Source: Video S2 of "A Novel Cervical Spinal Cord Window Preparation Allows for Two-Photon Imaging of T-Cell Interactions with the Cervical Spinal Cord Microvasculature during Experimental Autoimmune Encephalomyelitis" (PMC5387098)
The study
The authors open a surgical window over the cervical spinal cord (C2-C5) of living, anaesthetised, ventilated mice and film immune cells and small blood vessels there during experimental autoimmune encephalomyelitis (EAE), a mouse model of multiple sclerosis.

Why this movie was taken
It is an example of the method in a mouse at EAE onset (day 22 after immunisation). In vitro activated CD4+ T cells from 2D2-GFP mice (T-cell receptor specific for a myelin peptide, MOG 35-55) were infused through a carotid catheter. Green: GFP T cells. Red/orange: blood vessels, labelled by injected Alexa Fluor 594 anti-endoglin antibody; the caption calls them post-capillary venules. Some cyan signal is visible but not explained in the caption; in this paper the blue channel can collect collagen second harmonic signal or CMAC-labelled T cells. Excitation 780 nm; field 400 x 400 µm, depth 47-91 µm, 12 planes 4 µm apart. Single panel, 28 frames, about 20 s apart, clock 0 to 9 min. Scale bar 50 µm.

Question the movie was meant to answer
How do the transferred T cells behave relative to the vessels over several minutes?

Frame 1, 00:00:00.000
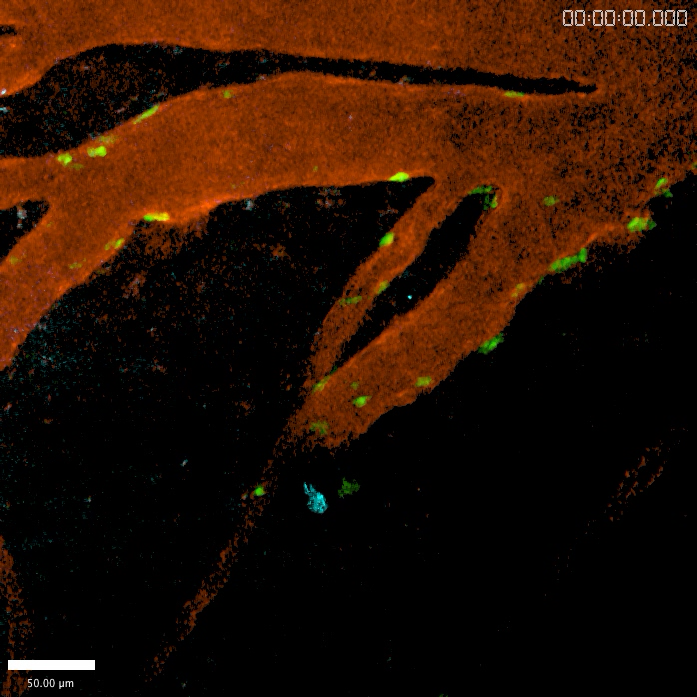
This is a branching venous network at the cord surface during EAE onset, where small venules join wider trunks. Post-capillary venules are the main site where leukocytes leave blood for the CNS. In other EAE work, inflamed endothelium displays VCAM-1 and ICAM-1; activated CD4+ T cells arrest through α4β1 integrin, then crawl using LFA-1, sometimes against flow, until they find an exit site. The 2D2 T cells recognise MOG, but holding on to endothelium depends mainly on integrins and chemokines, with antigen recognition expected to matter more once they meet antigen-presenting cells outside. The movie tests whether these cells stay put, crawl, detach or cross.

Interaction with the vessels is already well under way. Most of the two dozen or so GFP T cells lie along venule margins, in the branch forks or over the vessel face, and several are drawn out along the wall, as adherent cells would be. Anti-endoglin signal fills the lumens as well as edging the walls, so some antibody is probably still circulating. At least one T cell appears outside the labelled vessels, near an unidentified cyan body. A cell at the margin could be luminal or perivascular, since the depth projection cannot separate the two, and motility cannot be judged from one frame.

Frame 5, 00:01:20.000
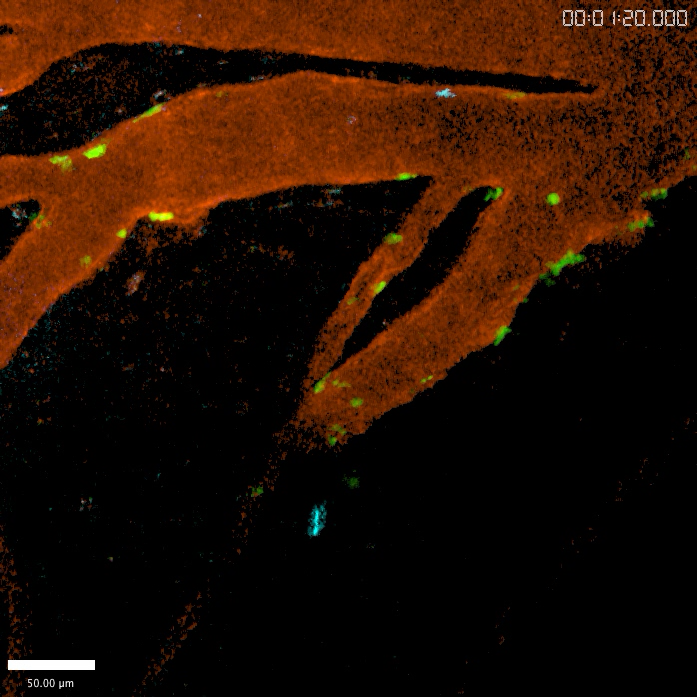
The T cells remain engaged with the venule wall: most arrested or barely advancing, a few crawling. Cells on the trunk walls stay within about a cell length over 80 s, which blood-borne cells could not do, so firm integrin adhesion is likely. One GFP cell on the outer margin of the lower branch creeps along the wall toward the trunk, roughly 8 µm. The large elongated T cell near it lengthens and remodels without leaving its place, as if probing the wall. Flow direction is not shown, so upstream and downstream cannot be assigned.

At the fork at the far end of the trunk, a T cell just inside the wall shows, from 0:40, a small GFP patch beyond the endoglin edge. It could be a process pushed through the wall, the usual prelude to crossing, or part of a cell at another depth.

The cyan body outside the labelled vessels advances about 12 µm away from the branch while narrowing. This steady migration argues for a motile cell rather than collagen, perhaps a CMAC-labelled T cell or an autofluorescent phagocyte. The GFP cell beside it hardly moves. Another cyan object appears at the trunk wall within 20 s and holds one site for a minute, so it could be another arrested cell.

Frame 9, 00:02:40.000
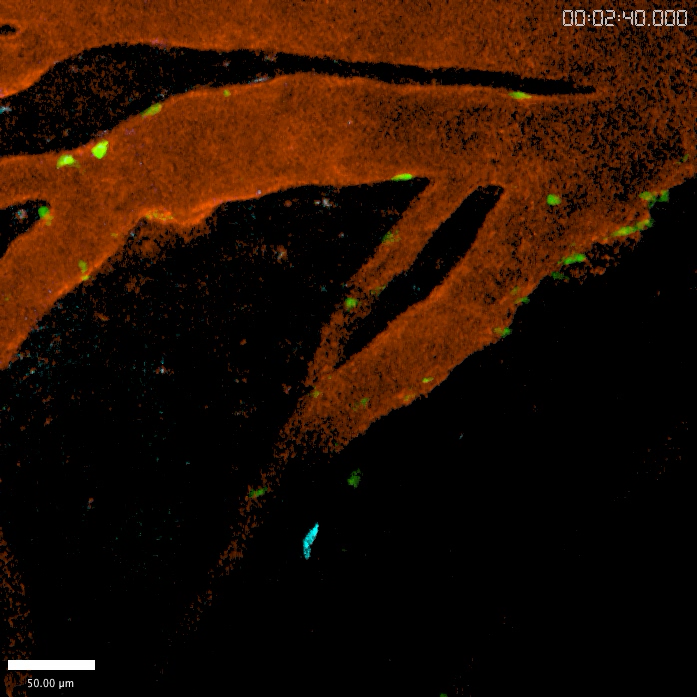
One T cell now lies mostly outside the labelled wall, while the others hold and remodel. At the fork at the far end of the trunk, the cell that showed a GFP patch beyond the endoglin edge has most of its body there by 1:40, about 8 µm from where it lay at 0:20, with a fainter part still over the vessel. At 2:20 almost none overlaps the vessel; by 2:40 it straddles the edge again. This looks like diapedesis under way, but the depth projection could also superimpose two cells or one moving over the vessel surface.

Elsewhere crawling is intermittent. The GFP cell that had crept along the lower branch stays put and draws into a smaller shape. Its larger neighbour sends out a curved process, then compacts, leaving dim GFP beside it (a tail, or a second cell). The next cell along stretches out on the wall, and a rounded cell on the vessel face does not move. Such stop-and-go probing fits integrin bonds being made and released.

At the fork between the two branches, one GFP cell shifts about 10 µm onto the vessel face while shrinking until undetectable; it may have crawled out of the imaged depth or detached.

The extravascular cyan body continues at about 9 µm/min, supporting a migrating cell. The cyan object at the trunk wall is gone by 1:40.

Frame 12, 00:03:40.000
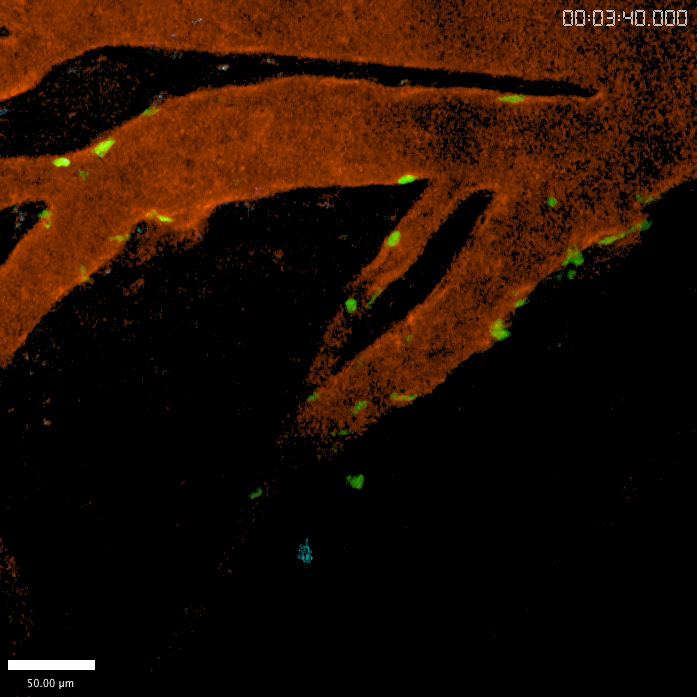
The T cell that had extended beyond the wall at the far trunk fork draws back: its body straddles the endoglin edge at 3:00 and only a small part remains outside by 3:40. A cell that had begun to cross and then withdrawn would do this; partial diapedesis, begun but not completed, is known from CD4+ T cells on brain endothelium in vitro [PMC6970977]. A shift in depth is not excluded.

Other T cells are held at the wall, and crawling runs in both directions. The stretched GFP signal where the lower branch meets the trunk resolves into two cells: one stays at its end, and the other crawls about 9 µm in 40 s away from the trunk, opposite to the earlier creeping cell. Opposed paths argue against passive rolling with flow and fit integrin-dependent crawling, which goes with and against flow in spinal cord venules in EAE [PMC6970977].

The large neighbour stays anchored but turns from a smooth, elongated cell into a lobed one. The dim GFP beside it keeps a separate outline, so it is more likely a second cell than a tail. The cell that had drawn into a small shape enlarges across the vessel margin without advancing, probably spreading or probing.

The extravascular cyan body advances about 8 µm, then stalls and dims. A nearby thin vessel fades too, so a focal shift probably contributes.

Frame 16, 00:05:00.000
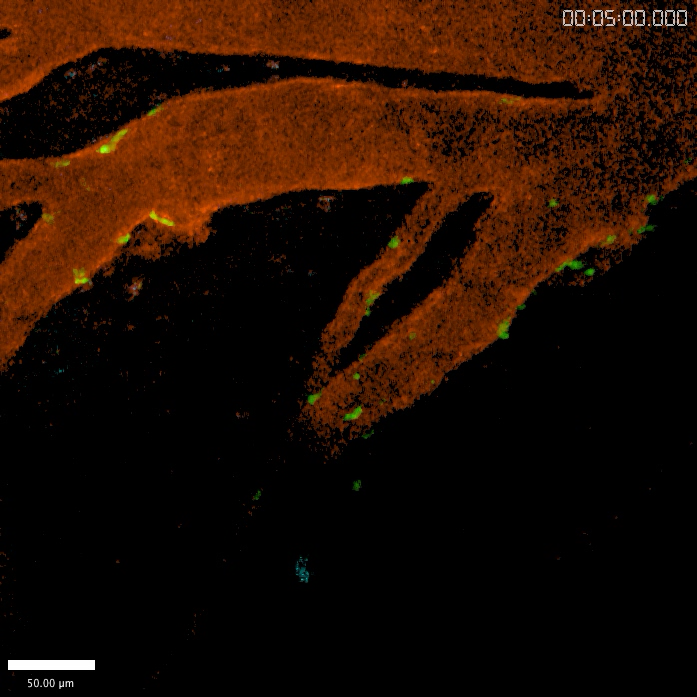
The T cells mostly remain arrested on the venule wall. At the far trunk fork, the cell that had extended outside lies wholly within the endoglin edge from 4:20 and then dims, so that excursion did not end in a completed crossing here.

The dim cell beside the large lobed T cell now moves independently: it shifts about 11 µm toward the trunk while the large cell stays anchored and reshapes, which supports a second cell rather than a tail. It lies just outside the main vessel edge, in a ragged fringe of endoglin signal, so it could be crawling along the outer face of the wall or inside a small vessel there; how it came to be there was not captured.

The cell that had spread across the lower-branch margin narrows again in place, which fits reversible probing and gives no sign of exit. On the opposite trunk wall, a compact T cell becomes a streak about 25 µm long, either stretched out or overlapped by a neighbour.

The cyan body moves about 10 µm farther away and regains brightness midway, so its earlier stall was brief and the dimming probably focal. The GFP cell near it pulses in size without net migration. Many wall cells also dim and recover together, so disappearances here are weak evidence of detachment.

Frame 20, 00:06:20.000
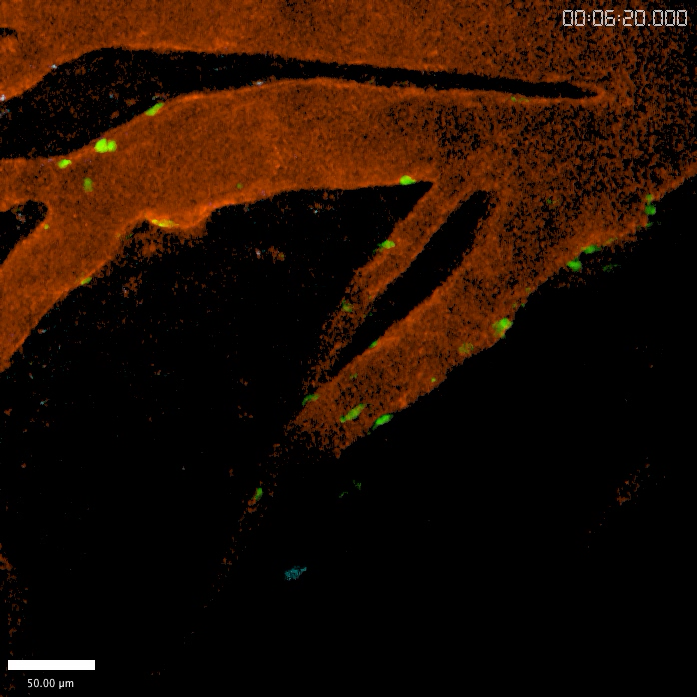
The T cells keep crawling in opposite directions on the venules, and the wall probably gains a new arrest. On the lower branch a bright GFP cell appears just inside the margin within 20 s, then stays there but dims. It is absent from earlier frames with similar focus, so capture from blood is plausible; a cell rising from another depth is not excluded.

The dim cell in the endoglin fringe keeps going the same way, about 11 µm in this interval and nearly 30 µm since 3:00, if it is one cell through its faint moments. This is the most sustained GFP migration so far, unlike the short creeps of cells on the wall. Meanwhile a wall cell appears to come about 12 µm in the opposite direction, toward the large lobed cell, which holds its place.

Near the branch tip, one T cell creeps about 12 µm along the outer wall toward the trunk in a minute, then pauses, while a neighbour on the vessel face stays put, so this is not tissue drift. The trunk-wall streak shortens into a two-lobed form, one cell recoiling or two touching.

The cyan body slows to about 5 µm and its path bends toward the thin vessel. No crossing is seen.

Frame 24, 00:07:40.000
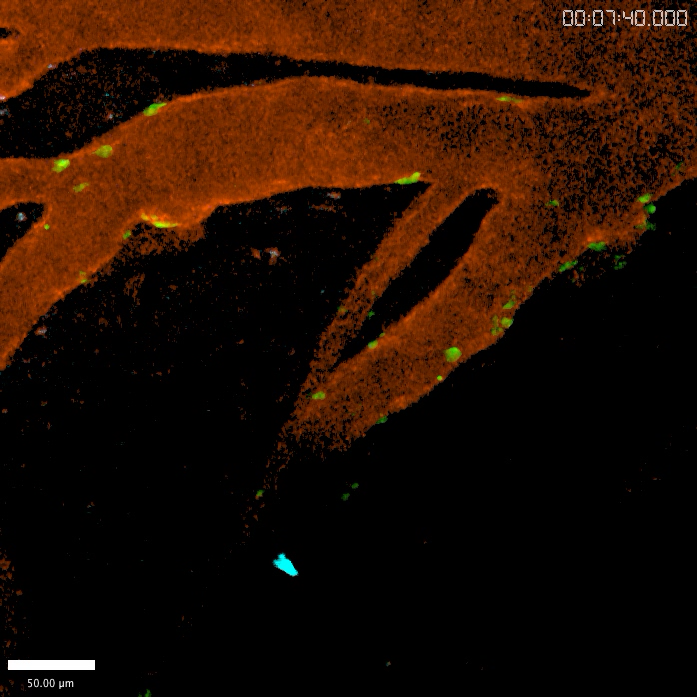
The T cells are still mostly held on the venule wall, and the cell read last time as a possible new arrest on the lower branch is firmly adherent. It regains brightness within 20 s, then creeps about 8 µm away from the trunk. Its brief dimming suggests that a depth shift could also explain its arrival, so capture from blood is less certain.

Where that branch meets the trunk, the large lobed T cell arches, thins and edges about 5 µm away from the trunk, while the wall cell that had approached it backs off about 4 µm the other way. Any contact was short-lived, with each probably following its own adhesion cycle. The dim cell in the endoglin fringe advances about 7 µm more. The T cell on the vessel face near the branch tip fades and is undetectable from 7:00 to 7:40, although a wall cell beside it persists; detachment or movement out of the imaged depth would both fit.

Outside the vessels, the GFP cell that had stayed in place since the start reappears drawn out away from the branch tip, in two parts about 10 µm apart: probably one cell stretching to move, though two cells would fit.

The cyan body brightens, lengthens and moves about 7 µm on a path bending back toward the thin vessel and its branch, as a motile cell would. No crossing is seen.

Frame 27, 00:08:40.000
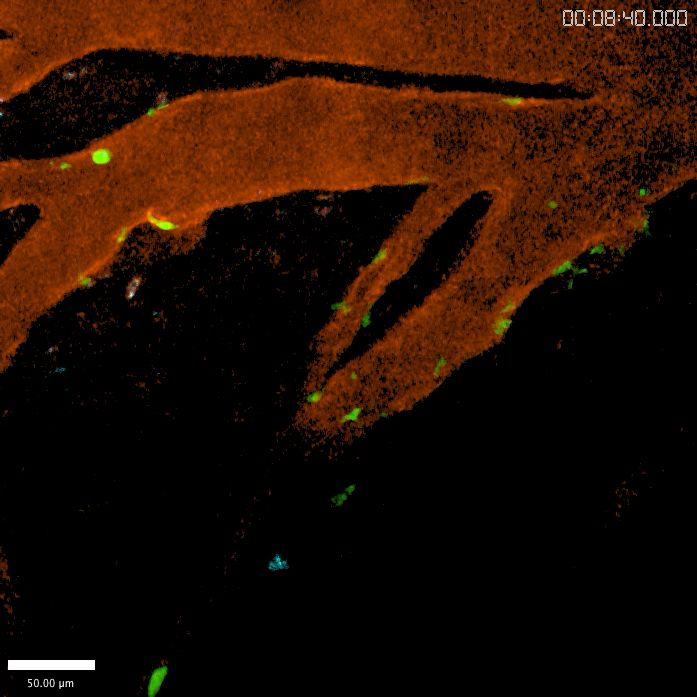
Along the thin, faint vessel beyond the branch tip, a T cell appears to be crawling: over a minute an elongated GFP cell about 17 µm long comes steadily into view at the field's edge, aligned with the vessel's faint endoglin trace. It could lie inside or alongside that vessel.

Elsewhere adhesion holds. On the lower branch, the rounded T cell becomes narrow and probably shifts about 10 µm away from the trunk, though a small neighbour makes its identity uncertain. The large lobed cell keeps its place and seems to extend short processes away from the venule, which fits probing but is not a crossing. The dim cell in the fringe stops travelling along the branch and turns about 7 µm toward the main vessel edge. On the opposite trunk wall, a dim cell is replaced within 20 s by a bright, round one; the same cell rounding up or a new arrest would both fit.

A T cell is visible again on the vessel face near the branch tip, making detachment there less likely. The GFP cell outside the vessels is now about 10 µm from its long-held site, so it probably moved. The cyan body dims but still advances about 4-5 µm toward the thin vessel, close to its recent pace; the vessel beside it also fades, so depth probably contributes to the dimming.

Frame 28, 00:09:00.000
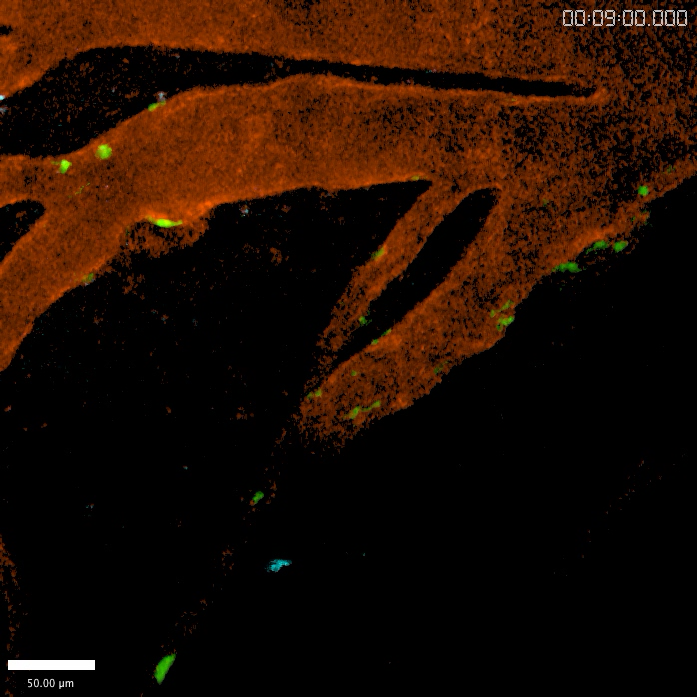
Crawling along the thin vessel is better supported: the GFP cell there moves about 8 µm toward the branch tip, its trailing end now clear of the field edge, while the nearby cyan body keeps its place and becomes more elongated. The vessel's endoglin trace is clearer and in line with the cell, though inside and alongside remain unresolved. A second T cell farther along this trace, held at the same spot since 0:00, comes back into view, so one cell crawls on a vessel where another stays arrested.

The large lobed T cell no longer shows its short processes and looks smooth against the wall, as reversible probes would leave it. The fringe cell brightens close to the vessel edge, next to a wall cell. The rounded trunk-wall cell shrinks nearly in place as another brightens beside it. Several other T cells fade together, including the lower-branch cell and the GFP cell outside the vessels, so depth changes probably contribute.

Over nine minutes, most T cells stay with the venules, remodelling or crawling intermittently in both directions, consistent with integrin adhesion. One cell at the far trunk fork lay mostly beyond the endoglin edge around 1:40-2:20 and then came back, a possible incomplete crossing; no completed crossing is captured.

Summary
At EAE onset, activated CD4+ T cells adhere to cord venules, hold against blood flow and search the wall, a step that precedes exit into the CNS. In other EAE work, α4β1-VCAM-1 and LFA-1-ICAM binding support arrest and crawling. The movie shows the behaviour but not the molecules. At 0:00 most 2D2 GFP cells already lined the venules. From 1:20 they mostly stayed in place and changed shape, with intermittent crawling of roughly 8-12 µm. By 3:40 crawling ran both ways along the wall, unlike rolling with flow. At the far trunk fork one T cell pushed GFP beyond the endoglin edge from 0:40, lay mostly outside at 1:40-2:20, and was back within it by 4:20. A dim cell in the endoglin fringe travelled much farther than the others, about 36 µm between 3:00 and 7:00. The large lobed cell near the trunk stayed anchored, showing processes around 8:40 that were gone by 9:00. Between 7:40 and 9:00 an elongated T cell moved into view along the thin vessel, where another had been held since 0:00. An extravascular cyan body migrated, then slowed.

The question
The movie answers this partly. It shows clearly that most T cells remain associated with the vessels for minutes, arrested or crawling slowly with repeated shape change: compare the trunk-wall and lower-branch cells at 0:00, 2:40, 5:00, 7:40 and 9:00. Movement in both directions appears between 1:20 and 6:20. It does not establish crossing: the far-fork cell may have begun one and withdrawn, but no completed transit was captured, and projection over 44 µm of depth cannot separate luminal from perivascular cells. Capture and detachment also remain uncertain, because cells fade and return with focus and fast cells would be missed at 20 s intervals. There is no control, so antigen specificity is not tested.

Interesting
1. The T cell at the far trunk fork goes out and comes back over about three and a half minutes. Partial diapedesis is known from CD4+ T cells on brain endothelium in vitro [PMC6970977], so a reversed crossing is possible; overlapping cells or a depth shift would look similar. The excursion in projection is well supported, its meaning is not. Separate optical planes and a junction or basement-membrane label would decide.

2. Some T cells hold one site for nine minutes, at the trunk wall and on the thin vessel, while others crawl, and the fringe cell travels steadily outside the main vessel edge. Local adhesion-molecule or chemokine patches, low shear, or a perivascular position for the fringe cell could explain this. Arrest is well supported, the cause is not. VCAM-1/ICAM-1 labelling, flow mapping, a circulating dextran and α4 or LFA-1 blockade would help.

3. The cyan body slows from about 8-9 µm/min before 5:00 to about 3-5 µm/min afterwards, bending toward the thin vessel. I am fairly sure it is a motile cell. It is probably a CMAC-labelled 2D2 T cell, because the paper's Video S6 shows what looks like the same vessels with a similar cyan cell, and such T cells were infused there; any response to the vessel is a guess. Spectral imaging would test its identity, and tracking many such cells would test the turn.

